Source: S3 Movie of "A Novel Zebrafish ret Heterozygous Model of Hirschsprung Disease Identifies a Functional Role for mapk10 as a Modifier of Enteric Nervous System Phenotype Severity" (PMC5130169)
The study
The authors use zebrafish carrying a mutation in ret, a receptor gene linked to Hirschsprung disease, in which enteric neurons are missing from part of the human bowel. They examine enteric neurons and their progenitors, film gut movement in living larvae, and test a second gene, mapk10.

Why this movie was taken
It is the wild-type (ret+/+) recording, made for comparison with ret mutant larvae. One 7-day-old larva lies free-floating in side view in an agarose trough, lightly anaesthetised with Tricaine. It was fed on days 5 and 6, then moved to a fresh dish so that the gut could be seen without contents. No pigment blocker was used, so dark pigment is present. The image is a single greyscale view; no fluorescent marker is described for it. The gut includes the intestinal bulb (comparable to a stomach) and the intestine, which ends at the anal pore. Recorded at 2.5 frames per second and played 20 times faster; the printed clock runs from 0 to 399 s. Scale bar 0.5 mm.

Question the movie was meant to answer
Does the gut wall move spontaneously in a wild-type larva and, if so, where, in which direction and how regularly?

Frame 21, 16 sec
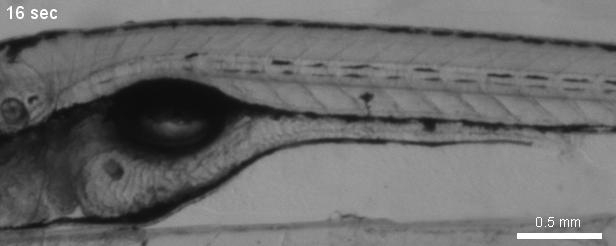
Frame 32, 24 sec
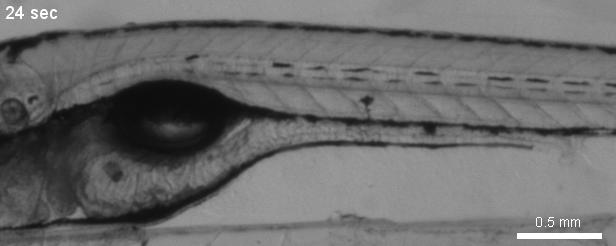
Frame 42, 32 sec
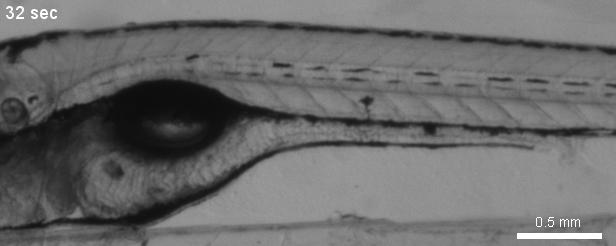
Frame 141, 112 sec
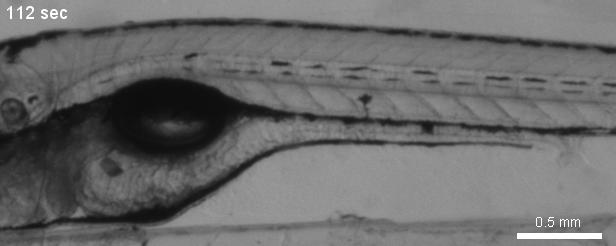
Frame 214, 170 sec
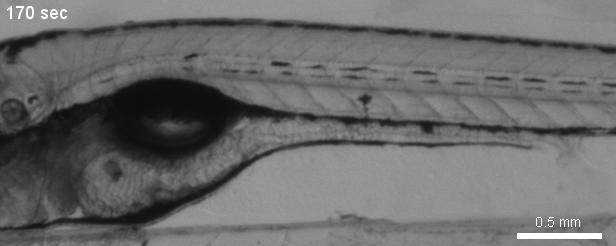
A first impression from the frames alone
Bulb restarts are locked to every third caudal wave, so the two regions may be coupled. From the times in the notes, restarts at about 111, 230 and 353 s come 16, 17 and 14 s before mid-intestinal waves at 127, 247 and 367 s. These are the 4th, 7th and 10th caudal waves, with two waves between restarts each time. This challenges my earlier reading that bulb and intestine keep separate time. Waves in the quiet bulb show that the intestine needs no bulb train, but not that the clocks are uncoupled. Inference: a 3:1 entrainment through enteric circuits, or one slow signal gating the bulb at a fixed intestinal phase.

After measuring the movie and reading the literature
Bulb restarts are not shown locked to intestine
In one normal fish larva three strong bulb squeezes each came about 15 seconds before every third intestinal wave, but two of the three came after the bulb's ripples had already resumed, and restart times measured directly do not keep a fixed lead.

The claim is that the bulb, after each quiet spell, restarts at a fixed moment in the intestine's cycle, once every three intestinal waves. The tests that would settle it (blind scoring in many wild types, long recordings, separating the regions) cannot be run on these files; mechanism is untested.

The intestinal rhythm is as described. Ten waves pass towards the anus, 39.7 s apart, and those cited are the fourth, seventh and tenth. The bulb moments cited are real too. At 112, 232 and 352 s the bulb makes its three strongest squeezes, 14-16 s before those waves. Raw frames agree and the shape change is visible, although a block tracker finds only one of three at the junction.

Two of the three are not restarts. Retrograde ripples run through the bulb about every 13 s. In the first two quiet spells they weaken and have resumed before the squeeze. The third spell is nearly silent until 349 s, so that squeeze is close to a restart. The authors' brackets in Fig 3A start at about 91, 216 and 348 s, with lags of 36, 29 and 20 s. Of five restart scorings, four spread beyond the reader's 10 s limit and one (9 s) does not. One pause per three waves survives as a coarse count; a fixed lag does not. Single ripples hold no phase against the waves (R = 0.26, n = 8).

The squeezes' tight lags are weak evidence. Two steady, independent rhythms with periods close to 3:1 would look locked over three cycles. Simulation gives such tightness in 4% of runs and 5 s or less in 12%, before counting the freedom to choose marker and ratio. The 4% still counts for the reader.

Neither of two other movies shows the lock. In the heterozygote the bulb's troughs fall at phases 0.21, 0.18 and 0.83 and bulb motion is not aligned with the waves (p = 0.66), though that motion is weak. In the homozygote bulb ripples wax and wane with about three local intestinal events.

What survives is smaller: in this wild type, aboral bulb movement precedes intestinal waves generally (p = 0.0065 at x 200-250). Because waves begin nearby, this may be their start or passive pull; the oral bulb is marginal (p = 0.05-0.06).

The paper plots both patterns together, but passages read make no phase comparison. Waxing and waning from coupled pacemakers is known in mouse; applying it here is inference. The authors' 16-minute recordings could test the lock.

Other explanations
1. One-to-one coupling near the bulb-intestine junction (about 15%). For: wild-type velocity at x 250-300 is aligned with caudal waves (0 of 2,000 surrogates as large); p = 0.0065 at x 200-250, 0.05 at x 140-200, 0.0585 at x 85-130 (uncorrected). Movement is oral-ward about 17 s and anal-ward about 8 s before. Against: these windows adjoin or include the wave's origin; passive pull is not excluded; not seen in S4 (p = 0.66).

2. True 3:1 entrainment or a slow gate (about 10%). For: 3 of 3 squeezes within 2.4 s; coarse count holds. Against: one larva, restarts scatter in 4 of 5 scorings, no repeat in S4.

3. Whole-body tilt leaking into the measurement (about 5%). For: the trunk also shifts at 112, 234 and 354 s and has a 39 s spectral peak. Against: the bulb's two ends move oppositely and its shape changes; trunk motion is not significantly aligned with caudal waves (p = 0.11). Gut movement may cause the tilt.

4. Beating of coupled pacemakers making bulb trains wax and wane, as in mouse intestine (PMC7494877; about 5% as a separate account). It could explain the pauses without a caudal clock. Untested here, and compatible with the best explanation.

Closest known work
NEAREST: PMC5130169 (opened): same movie; describes cyclic retrograde bulb trains and regular anterograde waves and plots both; no phase comparison in the passages read. What is left as new is only three squeezes at a fixed lag in one larva, not an established lock.
PMC8821699 (opened, passages): larval zebrafish gut; ascending and descending waves from one site, and a weaker regular caudal cycle of 1-2 per min, similar to the 1.5 per min here; no 3:1 relation seen.
PMC7494877 (opened, passages): mouse small intestine; contraction amplitude waxes and wanes at frequency steps between coupled pacemakers; different species, no bulb-intestine lock.
PMC8874353 (opened, passages): chick hindgut waves coupled one-to-one to cloacal contraction; other end of the gut.
PMC11602112 (opened, passages): zebrafish bulb and posterior intestine frequencies measured separately; no cross-phase seen.
PMC6357389 (opened, passages): zebrafish shank3 mutant motility; no phase relation seen.
PMC6568239 (opened, passages): wrasse gut maps; ripples travel both ways; no regional lock seen.
The earlier zebrafish motility papers these works cite were not found in the searches and not read.

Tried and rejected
Repeated or spliced frames: none. Registration artefact: squeeze times unchanged in raw frames. Independent block tracking: 3 of 3 at the oral end, 1 of 3 at the junction, so the squeeze ranking depends partly on method. Wave-level lock (three 13 s bulb waves per 40 s caudal wave): phases scattered, R = 0.26, n = 8; in S4 the ratio is about 2.5 (16.7 against 41.1 s). Trunk-tilt coupling: p = 0.11 wild type, 0.12 S4. Positive controls: the directional filters recover the visible bulb waves and caudal waves of the wild type and the caudal waves of S4; weak wild-type waves 5 and 8 need the lower threshold of a check. S4 bulb motion is weak, and its first 25 s (a body jump) were left out of the alignment test.

